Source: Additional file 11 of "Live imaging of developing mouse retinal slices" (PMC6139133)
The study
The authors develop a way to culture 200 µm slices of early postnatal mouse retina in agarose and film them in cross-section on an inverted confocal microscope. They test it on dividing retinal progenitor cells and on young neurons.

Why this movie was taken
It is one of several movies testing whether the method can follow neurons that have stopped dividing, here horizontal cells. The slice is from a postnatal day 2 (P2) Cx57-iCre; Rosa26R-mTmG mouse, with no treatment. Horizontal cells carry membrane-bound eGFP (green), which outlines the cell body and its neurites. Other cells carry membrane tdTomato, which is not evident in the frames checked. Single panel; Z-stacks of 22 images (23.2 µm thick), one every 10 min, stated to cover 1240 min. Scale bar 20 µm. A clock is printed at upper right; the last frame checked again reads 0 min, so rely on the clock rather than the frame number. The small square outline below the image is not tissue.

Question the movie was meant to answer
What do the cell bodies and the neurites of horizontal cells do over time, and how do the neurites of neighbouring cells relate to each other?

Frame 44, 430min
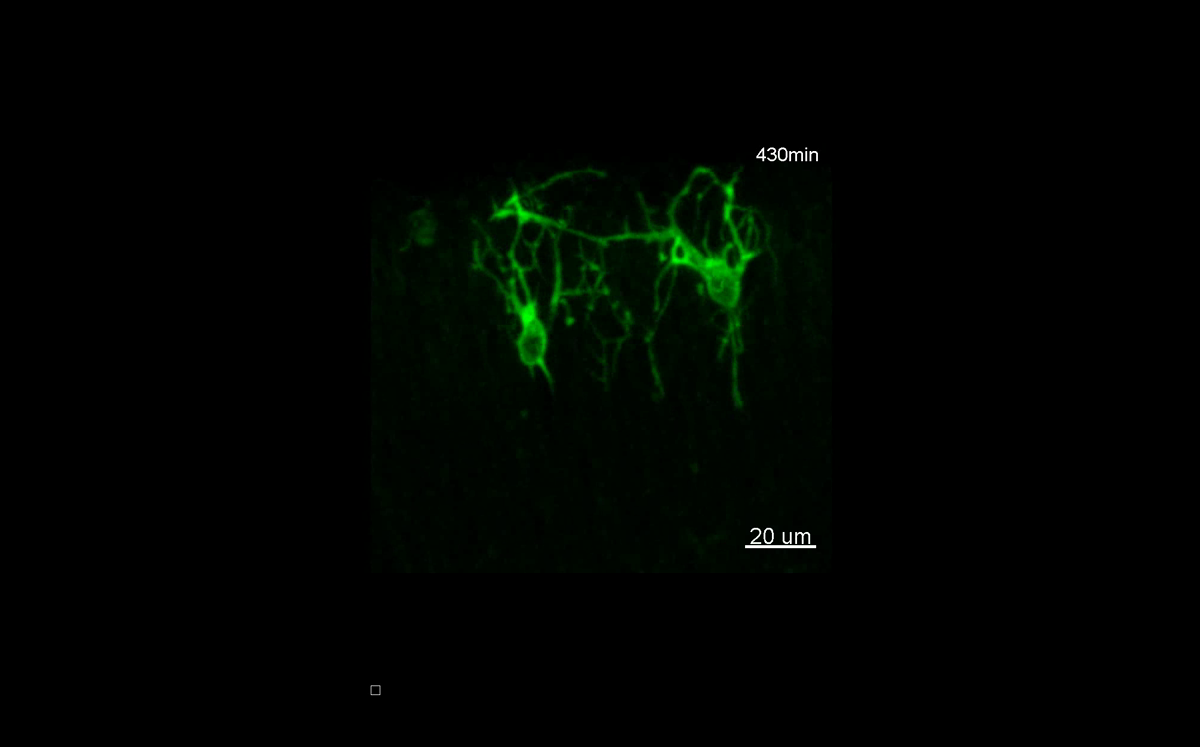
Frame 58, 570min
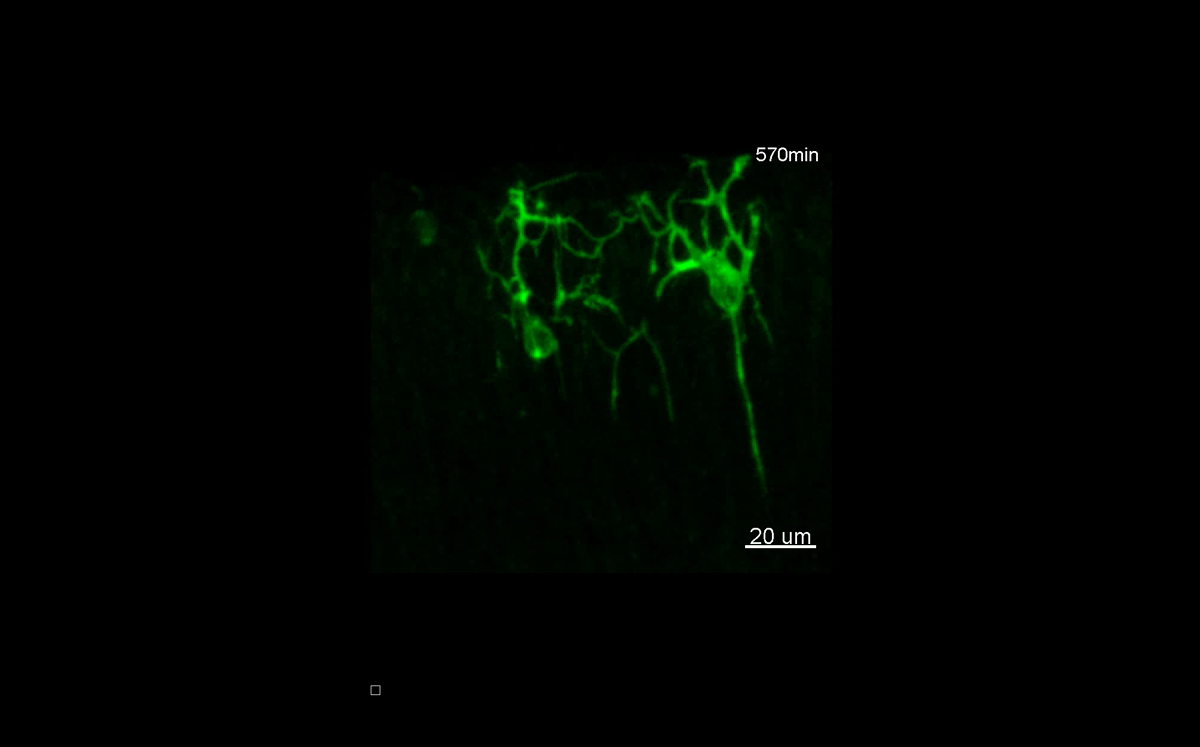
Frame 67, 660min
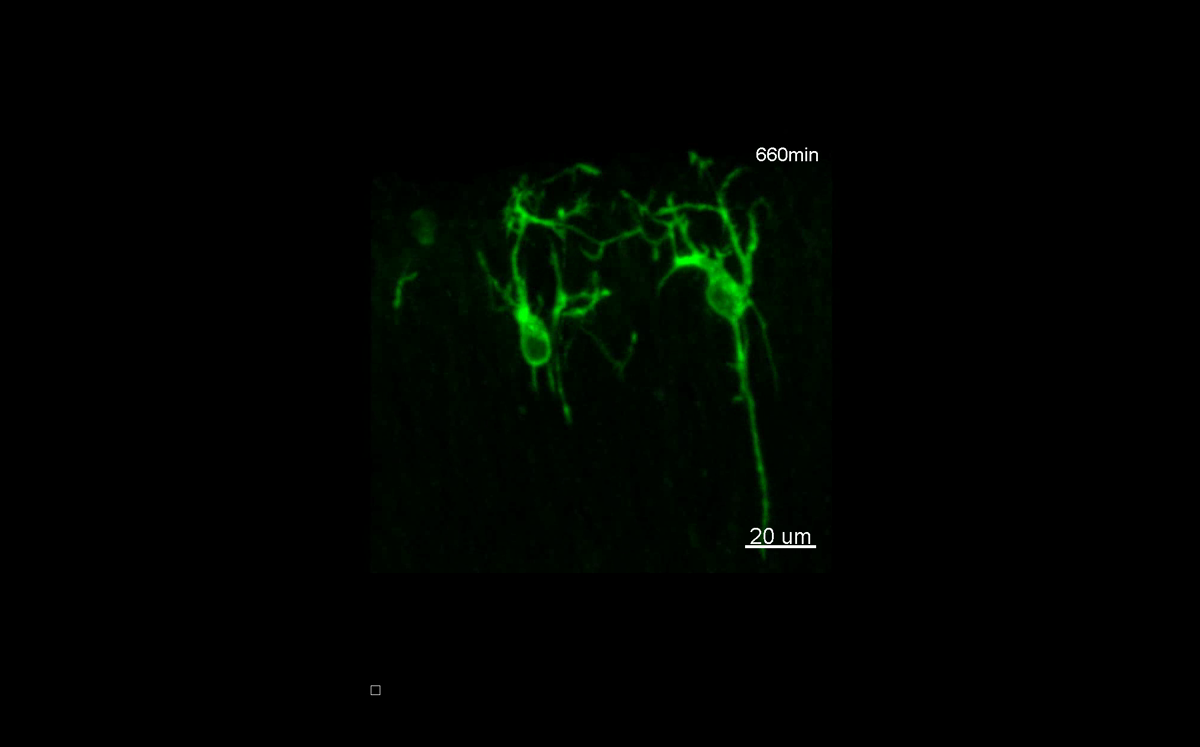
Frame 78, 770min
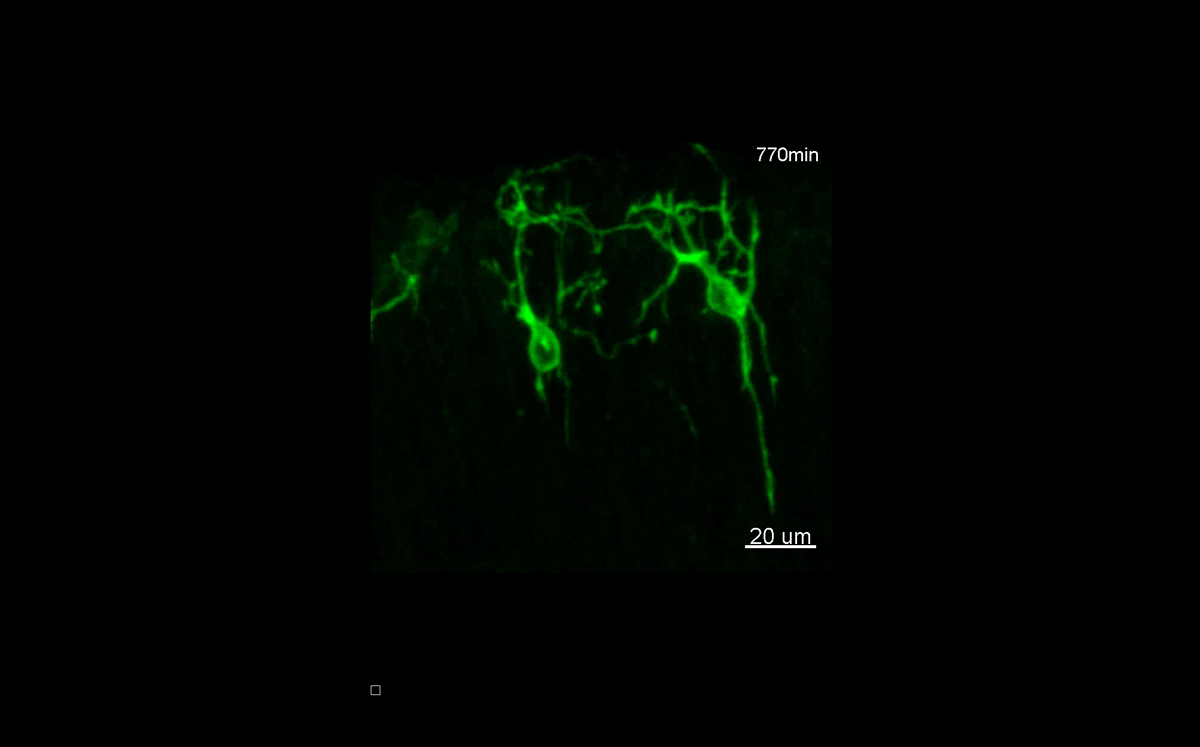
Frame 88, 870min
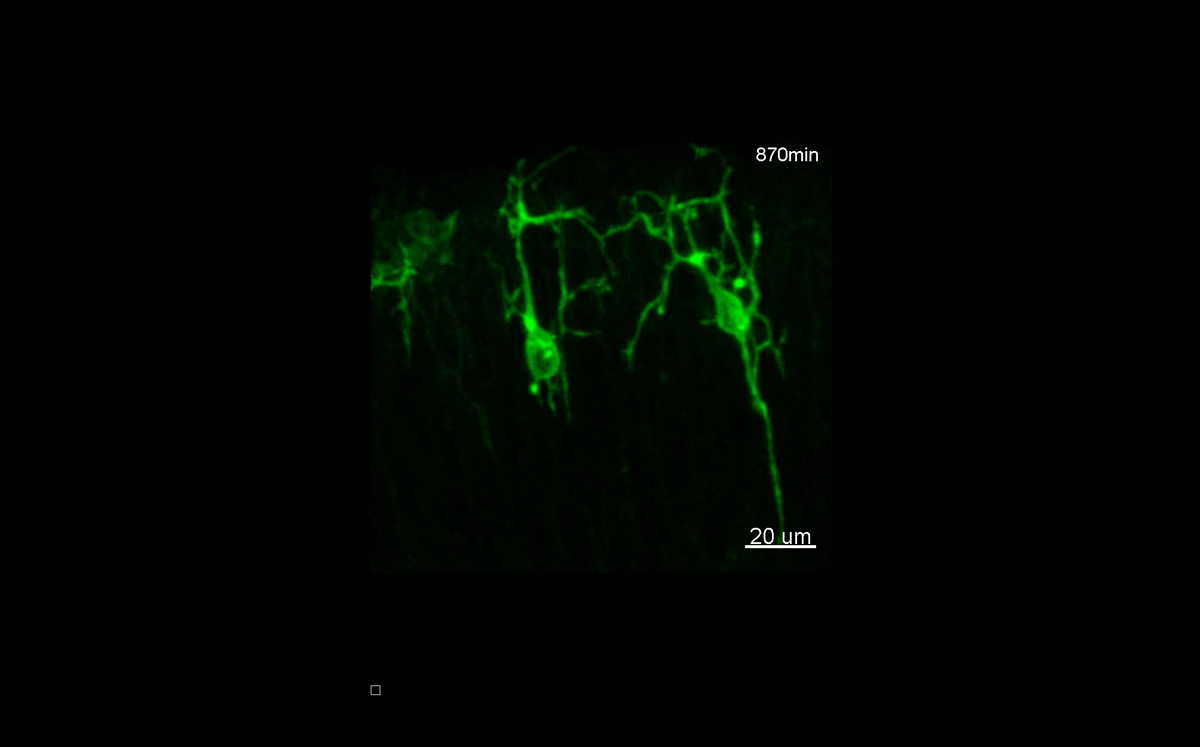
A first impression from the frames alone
The bridge bends around one node that hardly moves sideways for about 11 h. Seen: from about 350 to 1020 min the junction or kink in the bridge, usually bearing a basal twig, keeps nearly the same lateral position (within roughly 1 to 3 µm by eye). The strands on either side go taut, sag, arch and straighten, and the first cell's soma shifts sideways. The node itself mainly drifts apically by several µm. The notes read the changing shapes as changing tension along one strand. Inference: a fixed node suggests a local anchor, either a homotypic contact or adhesion to an unlabelled radial cell or photoreceptor, with each side remodelling independently. The identity of the anchor is unknown.

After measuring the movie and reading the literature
A neurite bridge keeps one still joint
In one pair of young retinal horizontal cells, a joint in the thin bridge between them stayed within about 2.4 µm sideways for nearly 12 hours while the strands on both sides changed shape, but another joint in the same arbor was just as still, so the movie shows a persistent joint and not what, if anything, anchors it.

Tests that could not be run come first: the red channel, z-stacks and laser cutting are not available, so registration to unlabelled neighbours, depth, contact partner and tension are all untested. One test came out against my first reading: the upward drift is not special to the joint, because cell 2's hub rises about as much (8.0 against 7.5 µm) and the apical edge follows at one threshold, though not at two higher ones.

What is seen is one joint in one pair of horizontal cells in one movie. A thin apical bridge joins the two cells. From 350 to 1050 min its joint has a lateral SD of 0.54 µm and a range of 2.4 µm. The tracker favours stillness; an ungated path measure gives the same median, but only 66% of pictures lie within 1 µm, because it sometimes follows another strand. Enlarged frames show a continuous joint, usually with a basal twig. Of 544 linked branch-point tracks, 4 last from f30 to f110, and this is the only one in the gap between the cells. Before f36 there are two kinks, and after about f107 the joint shifts.

The two sides do change separately. The left limb steepens to 54° and then becomes level; a second left strand attaches and leaves; the right limb crinkles and later arches. Both somas shift right by 6-7 µm without towing the joint (slopes about 0.05).

Does this need an anchor? For it: at f57-62 the right limb bows, by 2 µm or more in 5 of 6 pictures, while the left is nearly straight, and the joint stays within 1 px. Against it: cell 1's corner is as still (SD 1.8 against 2.6 px in the same linking); the independent faint cell is still over f36-68; node x correlates modestly with limb angles (r = 0.42); and crinkling was missed by a smoother measure. Ordinary embedding in a laterally quiet apical layer is the simpler inference.

The other horizontal-cell movies show one shorter preparation, without such a long-lived joint (0 of 1). The source paper reports persistent lateral overlap and not this joint (supplements). Work on axon zippers already treats junctions as force-balanced or attached. What is left as new is a single long track of a joint between two living horizontal cells. The first reader's description holds; the proposed anchor remains open.

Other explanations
(1) Specific local anchor, homotypic or to an unlabelled radial cell or photoreceptor: about 17%. For: at f57-62 the right limb bows 1.2-4.5 µm from straight (over 2 µm in 4 of 6 pictures, 2.0 in a fifth) while the left bows only 0.3-0.8 µm, yet node x stays 598.3-599.3 px, about 0.4 µm left of its median. A basal twig lies near the same x, 597-601 px. Against: equally still joint elsewhere; no partner seen; no tdTomato channel; drag from packed tissue would do the same.
(2) Free three-way junction in tension balance: about 7%. For: node x correlates with the limb-angle difference (r = 0.42). Against: limb angles change by about 50° or 40° with little sideways shift. Tension was not measured.
(3) Projection crossing, or tracker bias: about 3%. Against: seen by eye in enlarged frames. Depth cannot be tested.
(4) Drift correction or display pinning the image centre (x = 600): under 1%. The field borders are fixed, and somas move while joints do not.

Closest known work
Nearest, PMC6139133 (opened): the same movie; it reports persistent lateral overlap between neighbouring horizontal cells. What is left as new is the track of one joint within that overlap. Nearest in mechanics, PMC5478281 (opened): axon zippers in olfactory culture reach static equilibrium, and it cites that junctions not strongly attached to substrate must balance tension. Different cells, in vitro, followed over minutes. PMC13079198 (opened, passages): cultured P8 horizontal cells contact each other and unlabelled neurons; no fixed node in the passages read. PMC5931800 (opened, passages): starburst cells form transient homotypic contact networks. PMC8843091 (abstract only): retrograde zippering of C. elegans neurites. Huckfeldt 2009, PMC2743396: tried, not in the open collection; it is the most important unread paper here.

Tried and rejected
My own first reading, that the joint slides radially through still tissue, is withdrawn: the faint cell used as reference is reliable only to about f68, before most of the rise, and cell 2's hub rises as much as the node. Occupancy of x windows did not discriminate: many windows exceed 0.9. 2D background registration was unreliable. Streak tilt varied from 3° to 28° and cannot show that the node follows a radial fibre. A first, smoothed measure of right-limb straightness missed the crinkling (1.01-1.03 at f57-63); a second, using a farther end point and less smoothing, found it, except at f60 where it is weak, so that evidence depends on the method.

